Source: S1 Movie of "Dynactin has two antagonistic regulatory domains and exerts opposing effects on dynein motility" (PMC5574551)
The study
The authors purify dynein and dynactin from human HEK293 cells and watch single molecules on microtubules in vitro, to ask how two isoforms (1A and 1B) of DCTN1, the largest dynactin subunit, affect dynein. 1A has a Cap-Gly domain and a K-rich domain; 1B lacks the K-rich domain.

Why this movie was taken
It shows dynein with 1A-containing dynactin, in the experiments without the adaptor BICD2. There are no cells: taxol-stabilized pig brain microtubules are fixed to glass, with ATP, and imaged by TIRF microscopy at 25°C. For these experiments the paper gives 1 nM dynein and 2 nM dynactin. Left: Alexa 647-labelled dynein. Middle: GFP-fused 1A. Right: merge; the colours are not stated, but dynein appears green and 1A red. No microtubule channel is listed. Exposure was 100 ms; the frame interval is not stated. Playback is 10 times faster than acquisition. Scale bar 1 µm.

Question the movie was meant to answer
How do dynein spots behave on microtubules in the presence of 1A dynactin, and how do they relate to the 1A signal?

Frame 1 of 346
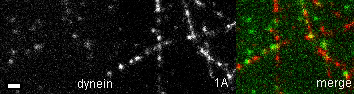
Purified dynein and dynactin are meeting here on fixed microtubules, with ATP but no cell and no BICD2. Dynein is a two-headed motor whose AAA+ rings use ATP to drive stepping toward the microtubule minus end. From other work, human dynein without dynactin and adaptor only diffuses or sits still (PMC5473941), and becomes strongly processive when an adaptor such as BICD2 locks it to dynactin. DCTN1 can also contact dynein's intermediate chain, and its Cap-Gly and basic K-rich regions bind tubulin, including its acidic tails (PMC3712912). The experiment therefore asks whether 1A, which has both regions, changes dynein's behaviour without an adaptor, and whether the two travel together.

At this moment 1A-containing dynactin is already well bound: its GFP puncta line up in beaded rows that reveal several crossing microtubules, although the filaments themselves are unlabelled. Dynein is sparser and dimmer. Several dynein spots coincide with 1A, including one at the bright crossing of the densely decorated filament and one near that filament's far end, but many 1A puncta carry no detectable dynein, so most of this dynactin probably holds the lattice by itself. The two channels are out of register by about 0.1 µm, so a dynein that seems to lie just beside 1A may still be on it; a few lie well clear of any 1A. Overlap in one frame could be complex formation or chance proximity on a crowded filament; shared movement or shared detachment would help separate these.

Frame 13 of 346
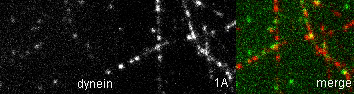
Most dynein is sitting still or exchanging on and off its binding sites, and no spot makes a visible run in this short interval. One dynein on the obliquely running filament, on or beside a dimmer 1A punctum, holds its position for most of the interval and then disappears, while the 1A there stays. Detachment or dye bleaching could explain the loss, but dynein and 1A do not leave together. The dynein near the crowded filament crossing on the other side of the field dims without vanishing, so one of two molecules there may have been lost.

A new dynein spot appears well away from any 1A row, so it may be on bare glass or on a microtubule lacking 1A. The dynein at the bright crossing of the densely decorated filament persists in place with 1A, which fits a shared anchored complex but does not prove one. The dynein near that filament's far end may shift slightly inward, by less than 0.1 µm, which is too little to call movement. Most 1A puncta also hold position, supporting the earlier guess that 1A grips the lattice independently, probably through its Cap-Gly and K-rich regions.

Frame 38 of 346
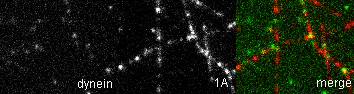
Dynein near the far end of the densely decorated filament is creeping inward along it, toward the crossing with its neighbour. It covers about 0.2 µm in this interval, less than a spot width, while other dynein and 1A stay fixed, so field drift is excluded. A 1A punctum shifts with it, which favours a physical link. Slow stepping, tethered diffusion or a flexing filament could each produce so small a shift.

Elsewhere dynein is still binding and releasing. One dynein lands on the obliquely running filament near a strongly bound 1A punctum, stays near that spot for part of the interval, then is lost while the 1A remains. Release or bleaching could explain this.

Where that filament meets its neighbour, dynein stays put throughout while the overlapping 1A signal weakens. Dynein can therefore apparently remain without steady 1A at that spot, although GFP bleaching or a partly lost 1A cluster could look the same.

The 1A population is more dynamic than I suggested earlier: bright puncta hold, but fainter ones rearrange, including on the stretch linking the oblique filament to the bright crossing. Rebinding or diffusion over the lattice, probably through weak electrostatic contacts of the K-rich region, would explain this better than motor-driven transport, since no dynein visibly accompanies them.

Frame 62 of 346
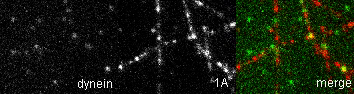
The dynein near the far end of the densely decorated filament keeps creeping the same way, by nearly 0.2 µm, with its 1A punctum moving alongside. It has now shifted about 0.4 µm since the start without reversing, which makes directed stepping more likely than tethered diffusion. An overlapping 1A punctum that keeps pace suggests that dynein and 1A-dynactin are joined.

The rest of the dynein alternates between long stationary binding and loss. One dynein lands beside a faint row of 1A puncta early in the interval and is still there at the end. A second, just along the filament from the bright crossing, holds its place for most of the interval and is then lost, while the crossing's own dynein and 1A remain. Detachment or bleaching could explain the loss, but this is another dynein that disappears without its neighbouring 1A.

The persistent overlap at the bright crossing fits a stable shared site, either dynein joined to 1A-dynactin or both molecules held separately. Being on 1A is therefore not enough to start walking there, as expected if most dynein remains autoinhibited without an adaptor.

Along the short stretch linking the crossings, 1A puncta keep changing position and intensity without accompanying dynein, which again favours rebinding or lattice diffusion over transport.

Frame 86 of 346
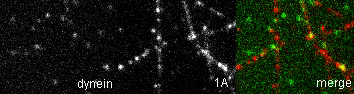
The dynein near the far end of the densely decorated filament continues its slow advance with 1A and is closing on a second, stationary 1A punctum ahead. It moves nearly 0.2 µm in this interval, while the dynein at the bright crossing and elsewhere stays fixed. Two 1A signals are distinguishable on this stretch: one advances under the dynein, and one holds its place in front. Filament flexing should shift both, so slow transport of a dynein-dynactin pair is now the better explanation, though it remains far slower than a typical processive run.

Where the oblique filament meets its neighbour, dynein again persists beside fluctuating 1A. Late in the interval another dynein lands off any visible 1A row, so detectable 1A is not needed for capture, although this could be glass.

On that neighbouring filament, a 1A punctum becomes diffuse and signal then concentrates farther along, with no dynein accompanying it. This again fits lattice diffusion or rebinding by 1A itself.

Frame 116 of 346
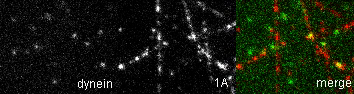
The slow dynein on the densely decorated filament keeps going the same way, now by about a spot width (0.3 µm), and its 1A advances with it. Several dynein spots elsewhere stay fixed, so field drift cannot explain it. The travelling 1A merges with the stationary 1A punctum it was approaching, so the combined signal looks elongated even though one part moves and the other does not. The steady direction and the shared advance favour ATP-driven stepping by a dynein-dynactin pair over free diffusion.

Beside the upper part of the densely decorated filament, dynein brightens, dims, shifts, brightens again and is gone by the end, without a matching 1A change. Repeated rebinding or a loose tether probably explains this flicker better than transport. Two other long-lived dyneins, on that upper part and on the upright filament, are also lost within a few frames of the end. The dynein that had landed on a side filament where 1A is sparse brightens and stays put. Strong local 1A is therefore not required for binding, and most dynein still does not walk.

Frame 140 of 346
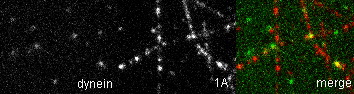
The slow dynein and its 1A are moving onto the stationary 1A punctum on their filament, still in the same direction, by about 0.2 µm. Dynein at the other crossings stays fixed. The travelling 1A and the fixed 1A now overlap as one bright signal, with dimmer 1A left behind, so their separate contributions cannot be told apart in a single frame. Dynein does not stop on meeting this lattice-bound dynactin, so the fixed punctum is not a strict roadblock.

Elsewhere dynein binds without walking. Two spots are lost or much weakened early, one beside the upright filament and one by the stretch linking the crossings, with 1A remaining nearby; release or bleaching would explain both. Dynein near the top of the oblique row persists, and a dimmer dynein signal overlaps 1A just below it, flickering but not advancing.

1A on the upright filament keeps redistributing among puncta without matching dynein movement, again favouring lattice diffusion or rebinding.

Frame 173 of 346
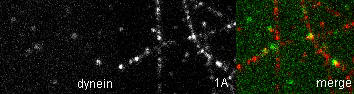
The slow dynein is now crossing the stationary 1A punctum and coming out on its far side, having advanced about 0.3 µm in the same direction. The brightest 1A stays where it was, because that punctum is lattice-bound, so dynein appears to lead it. Extra 1A signal nevertheless builds up on the leading side, under the dynein, so a travelling 1A probably remains with it while the fixed dynactin is left behind. The channel offset of about 0.1 µm also makes dynein look farther ahead of 1A than it is. Filament flexing should move the fixed punctum too, so slow stepping by a dynein-dynactin pair is favoured.

Dynein at the other crossings stays anchored. One near the linking stretch is lost early, and a long-lived one beside the oblique row disappears close to the end, by release or bleaching.

On the upright filament, a bright 1A punctum below the crossing disperses into weaker signal without accompanying dynein, and 1A along the linking stretch keeps rearranging. Both again fit 1A diffusing or rebinding by itself.

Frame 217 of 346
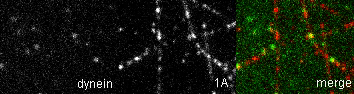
The slow dynein pauses at the edge of the stationary 1A punctum and then leaves it, taking 1A with it. It holds nearly still through most of the interval, then advances late, when the bright 1A signal splits in two: one part stays on the lattice and the other moves off under the dynein, nearly half a micrometre away by the end. The apparent breakup of the 1A cluster is therefore the departure of a travelling dynactin from a fixed one. The pause could reflect a temporary hold by the lattice-bound dynactin, but a spontaneous pause is equally possible. Dynein at the other crossings stays fixed.

Exchange continues elsewhere. One dynein visits the side of the oblique row only briefly, and another appears at the end directly on the bright 1A punctum at that row's far tip, possibly captured by dynactin already there. A long-lived dynein off any visible 1A row is lost late, by release or bleaching.

On the upright filament, 1A at the crossing becomes more elongated without dynein moving along with it, again fitting its own diffusion or rebinding.

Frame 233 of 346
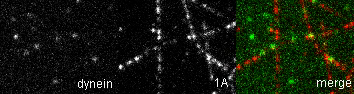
The slow dynein and its 1A travel together across the gap between the stationary 1A punctum behind them and the 1A at the crossing ahead. They advance nearly 0.2 µm in the usual direction, and in this gap the moving 1A is seen apart from the lattice-bound signal on either side. This is good evidence for a mobile dynein-dynactin pair and argues against dynein merely passing along a row of fixed dynactin.

Other dynein keeps exchanging. The dynein captured on the bright 1A punctum at the oblique row's far tip is lost partway through while that 1A stays, so bound dynactin did not secure it for long. Release or bleaching could explain this.

Several dyneins land away from any visible 1A: one disappears quickly, another persists to the end, and a bright one appears only at the end. These may be on glass.

Near the upper end of the oblique row, 1A weakens while dynein persists. Beyond the upright filament, faint 1A extends along the same line and a dynein appears close beside it. They could have arrived together or bound the same filament separately, and they do not travel far enough to tell.

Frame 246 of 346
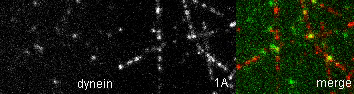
Dynein and 1A land together at the junction where the oblique row meets the upright filament. Beside the dynein already held there, a new dynein signal builds up over a few frames around mid-interval, and a 1A signal rises at the same place over the same frames. Their simultaneous arrival favours a dynein-dynactin complex captured from solution over dynein docking on dynactin already bound. The original dynein remains, and by the end the new pair has begun to shift along the upright filament toward it.

The dynein beyond the upright filament outlasts the faint 1A beside it, then blurs and is no longer held there. This weakens the idea that they were a stable pair; brief diffusion before release, or bleaching, fits the ending.

The bright dynein that had just appeared off any 1A row is lost within the first half. On the densely decorated filament, the slow dynein creeps another 0.1 µm in its usual direction with its 1A, approaching the crossing.

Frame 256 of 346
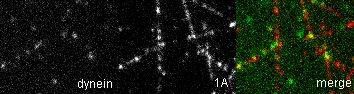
The complex that landed at the junction is now walking along the upright filament. It moves about 0.4 µm in this interval, past the dynein that stays anchored on the oblique row, so the two spots blur together as it goes by. 1A keeps pace with it: the signal leaves the landing site because it travels, not because dynactin has let go. Steady one-way progress over more than a spot width favours ATP-driven stepping.

The slow dynein on the densely decorated filament also makes one of its faster advances, about 0.2 µm, while dynein at the neighbouring bright crossing stays fixed. Its 1A moves with it and merges with the 1A already at the crossing ahead. Two dyneins are thus moving with 1A at the same time, on different filaments.

At the tip of the oblique row, dynein is captured again late on the same bright 1A punctum, which hardly changes. That suggests a reusable docking site, with dynactin already bound. A blurred dynein appears off visible 1A, probably mobile or loosely tethered.

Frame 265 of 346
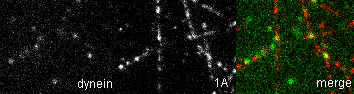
The dynein-1A pair on the upright filament separates clearly from the junction as it continues its run. It advances nearly 0.4 µm and reaches a bright 1A punctum that was already on the lattice, so its own 1A merges with that signal. The dynein it passed remains on the oblique row. Below the junction a dimmer dynein is also visible on the upright filament.

A different kind of movement occurs on the oblique row. The dynein docked on the bright 1A punctum at its tip leaves early, smears along the row, then settles two to three spot widths toward the junction. The tip 1A remains, so dynein left a lattice-bound dynactin and did not haul it. A faint 1A punctum lies under its new position, so one dynactin could have travelled with it or already been there. The slide covers about 0.8 µm in roughly three frames, several times faster than the steady run, and then stops, which fits brief diffusion or rebinding better than stepping.

The slow dynein on the densely decorated filament advances nearly 0.2 µm into the 1A-rich crossing.

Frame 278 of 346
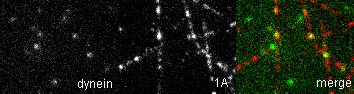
The running dynein crosses the bright lattice-bound 1A punctum on the upright filament and slows without stopping. It advances nearly 0.4 µm in this interval, at roughly two-thirds of its earlier pace. The 1A signal strengthens here because the travelling 1A adds to the fixed punctum. Lattice-bound dynactin could add drag, although a chance change in stepping rate would look the same. The dynein left at the junction stays put and looks brighter although little 1A overlaps it, so stable binding does not track local 1A.

Dynein's stop on the oblique row proves temporary. The molecule that slid there from the tip punctum holds at first, then fades over a few frames and is gone, while 1A remains along that stretch. The 1A beneath it was therefore probably already on the lattice. Release or bleaching could explain the loss.

A faint dynein appears early on the densely decorated filament, behind the slow dynein, and begins to shift the same way by less than a spot width. The slow dynein itself has nearly paused in the 1A-rich crossing. Beside the upper part of that filament, dynein forms a shifting blur, probably loosely tethered or rebinding.

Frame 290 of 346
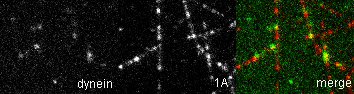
The running dynein leaves the lattice-bound 1A punctum on the upright filament, and its own 1A leaves with it. It picks up speed and covers about 0.5 µm, nearly two spot widths farther from the junction, without reversing. The single bright 1A cluster draws out, then separates into a leading punctum that overlaps dynein and a trailing one that stays behind. This is what a motile dynein-dynactin complex should do on passing a fixed dynactin, and it favours ATP-driven stepping over free diffusion. Filament polarity is unmarked, so the direction cannot be called minus-end directed.

The oblique-row dynein at the junction stays fixed, so drift is excluded. Farther along that row, a diffuse dynein signal slides away from the junction, then settles beside a bright, stationary 1A punctum, probably after brief diffusion and capture.

On the densely decorated filament, the faint newer dynein moves about 0.3 µm in the same direction as the slow dynein did, a second one-way movement on one track. The slow dynein stays at the crossing and brightens and elongates late, perhaps because a second molecule arrives.

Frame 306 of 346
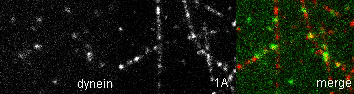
Dynein and 1A keep running together along the upright filament. They move about 0.6 µm, roughly two spot widths farther from the junction, at a steady pace and without reversal, while dynein at the junction and beside the filament stays fixed. The 1A under the dynein is well separated from the fixed 1A behind, so the two proteins are travelling as one unit over a stretch with little other dynactin. It is dimmer than many lattice-bound puncta, which would fit few dynactins in the moving complex. Persistence in one direction makes free diffusion unlikely and favours ATP-driven stepping.

A dimmer dynein on the same filament, below the junction, creeps in the same direction, without 1A that can be followed. On the densely decorated filament, the newer faint dynein slows as it nears the bright stationary 1A punctum there. Near the top of that filament, dynein becomes distinct beside 1A and holds. Another appears midway beside the linking stretch. The slow dynein at the crossing hardly advances.

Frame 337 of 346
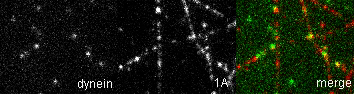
The dynein-1A pair on the upright filament continues its run and reaches another bright, lattice-bound 1A punctum. It advances about 1 µm over the interval, at nearly its usual pace at first and slightly slower near the end, while dynein at the junction remains fixed. The travelling 1A stays with dynein until it merges with the fixed punctum. Dynein does not stall there: it keeps inching through, so lattice-bound dynactin slows this complex at most mildly. Directed movement with dynactin can therefore occur without BICD2, though most dynein here still does not walk.

On the densely decorated filament, the newer dynein settles on the bright stationary 1A punctum and stays, so fixed dynactin may hold one motor and let another pass, or this motor may simply have stopped there. At the crossing, the slow dynein's elongated signal resolves into one compact spot as its trailing part disappears. This supports the earlier idea of a second molecule there, now released or bleached. Near the top of that filament, the bright dynein is lost early and only weak signal returns, while 1A remains, consistent with release and rebinding.

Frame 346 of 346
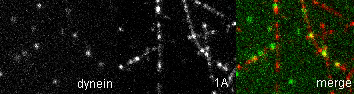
The dynein on the upright filament is working its way out of the bright lattice-bound 1A punctum. It moves about 0.2 µm farther from the junction, in the same direction and somewhat more slowly than before. The punctum's core stays behind, but the leading edge of the 1A signal advances with dynein, so its dynactin partner has probably come along; the two are not yet far enough apart to be sure.

On the oblique row, an elongated dynein signal separates into two, so more than one dynein was probably there. One stays between the junction and the bright 1A punctum; the other shifts about a spot width away from the junction, overlaps that punctum and remains there, dimmer by the end. The 1A hardly moves, which again fits a short slide or rebinding and capture by dynactin already bound.

Dynein at the junction and the slow dynein at the crossing stay nearly put, and another dynein lands late beyond visible 1A. Overall, most dynein is stationary or exchanging, but the two long movers have each travelled together with 1A.

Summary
Purified dynein and 1A-dynactin bind fixed microtubules here without BICD2. 1A decorates filaments from frame 1 and repeatedly redistributes without dynein, so much of it probably grips the lattice through its own Cap-Gly and K-rich regions. Dynein is sparser: some molecules come and go, while several, including those at two crossings, stay in place from frame 1 to 346.

Two dyneins make long one-way movements, and 1A travels with both. The slow one creeps along the densely decorated filament from frame 1, about 2.5 µm in all. Its 1A moves with it, merges with a stationary 1A punctum, and leaves with it after about frame 208; both then slow in a 1A-rich crossing after about 260. The faster one lands at the junction near frame 238, as dynein and 1A appear together, and runs about 3.5 µm along the upright filament by frame 346. It passes two fixed 1A puncta without stopping. Its pace is about 0.036 µm per frame, roughly five times that of the slow one. Two dimmer dyneins also shift one way, each in the direction of the longer mover on its filament. Other dyneins slide briefly and are recaptured (frames 256–265 and 337–346). The frame interval is unknown, but if it was at least the 100 ms exposure, the faster complex moved at no more than about 0.36 µm/s.

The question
With 1A, dynein shows stationary binding, exchange, brief slides and, less often, slow directed movement. The two long movers carry 1A: the moving 1A signal follows dynein, separates from fixed 1A, and crosses stretches with little other dynactin. This supports a motile dynein-dynactin complex without an adaptor, as does the joint landing. Persistence and a shared direction on each filament favour ATP-driven stepping, although filament polarity is unmarked. Most 1A carries no dynein, many dyneins on 1A do not move, and some bind where no 1A is seen, so overlap alone does not predict movement. Without dynein-alone or 1B movies, this one cannot show that 1A causes the movement. In other work, isolated human dynein only diffused or sat still (PMC5473941). Bleaching, dense 1A and a channel offset of about 0.1 µm also limit it.

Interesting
1. The faster mover arrived as dynein and 1A together and began to move within about ten frames. Mobile motors may be those that bind dynactin in solution, while dynein docking on bound 1A stays still or leaves. Confidence is moderate for the joint landing and low for the rule, which rests on one event. Sorting many landings by whether 1A arrives too, and blocking the intermediate chain contact, would test it.

2. Lattice-bound 1A may act as a weak brake. The faster complex slowed by about a third while crossing one fixed punctum (frames 265–278), and the slow one lingered beside another (frames 173–205), though it had entered that one without slowing. Confidence is low. Varying 1A density and salt, or deleting the K-rich region, while tracking speed on polarity-marked microtubules would test this.

3. Dynein docked twice on the same 1A punctum at the oblique row's tip (frames 217 and 256), leaving each time while 1A stayed, and one dim mover ended on another fixed punctum. Bound dynactin may be a reusable docking site. Confidence is moderate for repeated docking, low for direct binding. Comparing landing rates and dwell times on and off 1A would test it.

